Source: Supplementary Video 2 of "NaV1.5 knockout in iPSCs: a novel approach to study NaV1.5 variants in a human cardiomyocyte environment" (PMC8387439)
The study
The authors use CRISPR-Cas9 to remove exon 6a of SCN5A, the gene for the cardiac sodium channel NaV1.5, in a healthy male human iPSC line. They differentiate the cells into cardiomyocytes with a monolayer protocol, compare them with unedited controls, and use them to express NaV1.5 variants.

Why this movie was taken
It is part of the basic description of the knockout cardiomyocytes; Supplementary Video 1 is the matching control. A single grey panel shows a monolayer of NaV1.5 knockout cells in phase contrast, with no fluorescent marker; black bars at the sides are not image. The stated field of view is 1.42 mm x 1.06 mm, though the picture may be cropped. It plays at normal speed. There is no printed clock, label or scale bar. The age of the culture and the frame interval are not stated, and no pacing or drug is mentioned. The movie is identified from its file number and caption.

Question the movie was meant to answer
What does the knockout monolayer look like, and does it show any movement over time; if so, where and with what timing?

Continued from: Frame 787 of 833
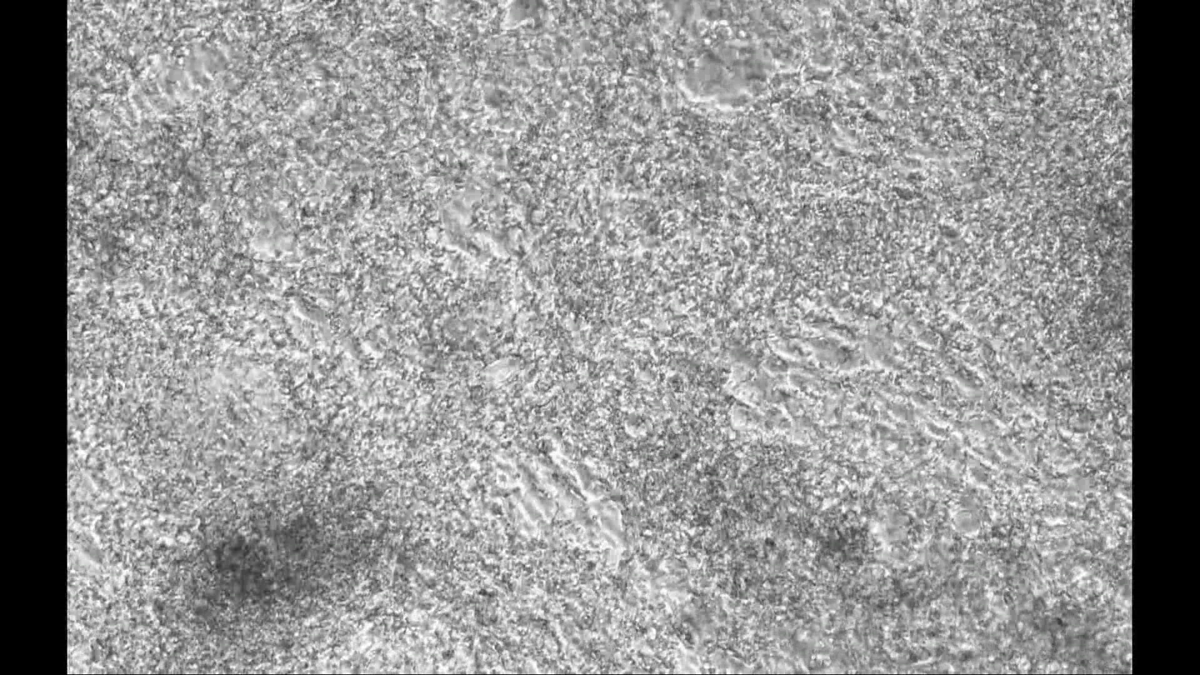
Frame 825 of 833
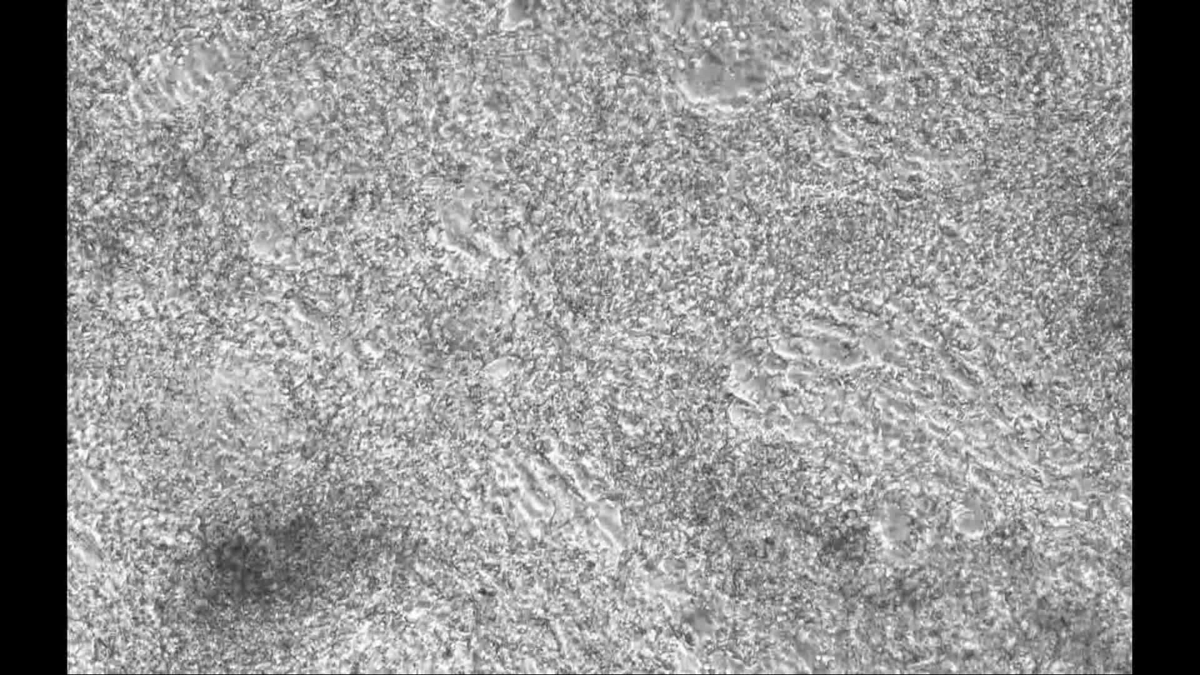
The knockout sheet completes one last full contraction, and its regions relax in the same order in which they began to shorten. The upper patch, round at frame 787, is creased from 793 through about 812 and round again by 819. The ridged field has released half of its deformation by about 805 and the small patch below it by about 808, while the upper patch is still creased. One region is therefore releasing tension before the other.

The upper patch starts about four frames after the ridged field but releases about seven frames after it, so its movement is not simply a delayed copy of the same twitch: it also lasts a little longer. Later excitation could account for the shared delay, and a longer local twitch or slower elastic recoil for the extra few frames. Passive pulling remains possible too, since the tissue between the two regions is stretched during the beat. At 825 the sheet is nearly relaxed, with calcium probably cleared; at about 80 frames per cycle, the next beat would fall after the movie ends.

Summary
The NaV1.5-knockout sheet beats spontaneously and regularly. The movie opens late in a contraction: the upper patch springs open between about frames 4 and 11. Ten contractions follow, beginning near frames 59, 139, 219, 300, 380, 460, 540, 620, 700 and 781, a cycle of about 80 frames. In the ridged field, structures shift abruptly, then return and rest about 30 frames after the beat began. The upper patch creases four to five frames later and reopens about seven frames later, as at frames 793 to 819. The tissue just below the ridged field shortens, while the band between it and the upper patch is stretched; the dark mound hardly changes position.

Pacemaker currents and calcium cycling probably bring the cells to threshold. L-type calcium current, perhaps with residual sodium current, probably carries the upstroke and triggers calcium release; clearing that calcium lets the sheet recoil. None of these currents is visible. Landmarks return after each beat to within a fraction of a micrometre, and the size of the movement stays constant.

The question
The movie answers clearly what the sheet looks like and that it moves, but timing only partly. The knockout cells form a dense, continuous layer with darker mounds and smooth, ridged patches. Rhythmic movement is clearest in the upper patch, the ridged field and the small round patch below it, with peaks of roughly 5 to 7 micrometres if the stated field fills the picture width; frames 59 to 81 show one onset and frames 793 to 819 one release. The cycle is about 80 frames, but without a frame interval its rate in seconds is uncertain. NaV1.5 is therefore dispensable for repeated contraction here. The movie cannot show upstroke speed. The matching control sheet also beats, about every 72 frames, less evenly, with smaller displacements and more nearly in unison; with one sheet of each, these differences cannot be assigned to NaV1.5.

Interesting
The ridged field leads the upper patch by four to five frames in shortening and about seven in relaxation, in every beat. I am confident of the order, much less of its cause: slow conduction without NaV1.5, or uneven stiffness and passive pulling. In the study's optical mapping movie, paced at 1 Hz, the knockout wave travels at about 2 cm/s against about 11 cm/s in control. Even at 2 cm/s the half millimetre between these regions would cost about one frame or less at 25 to 30 frames per second, so uniform slow conduction alone probably does not explain the lag. Voltage mapping, with NaV1.5 re-expressed and contraction blocked, would separate these.

The ten contractions are very evenly spaced, varying by less than one frame. I am confident of the regularity; one dominant pacemaker region is a guess. If playback is 25 to 30 frames per second, the rate is about 19 to 22 beats per minute. Wide-field calcium imaging could locate the origin, and HCN blockers or ryanodine could test the mechanism.

In the ridged field shortening is abrupt and release gradual, about 4 against 10 frames for most of the movement, whereas the upper patch rises and falls at similar speeds. Slow calcium removal, slow elastic recoil or, in the patch, passive drag by neighbours could produce this. Simultaneous calcium and motion recording, with SERCA inhibition, would distinguish them.

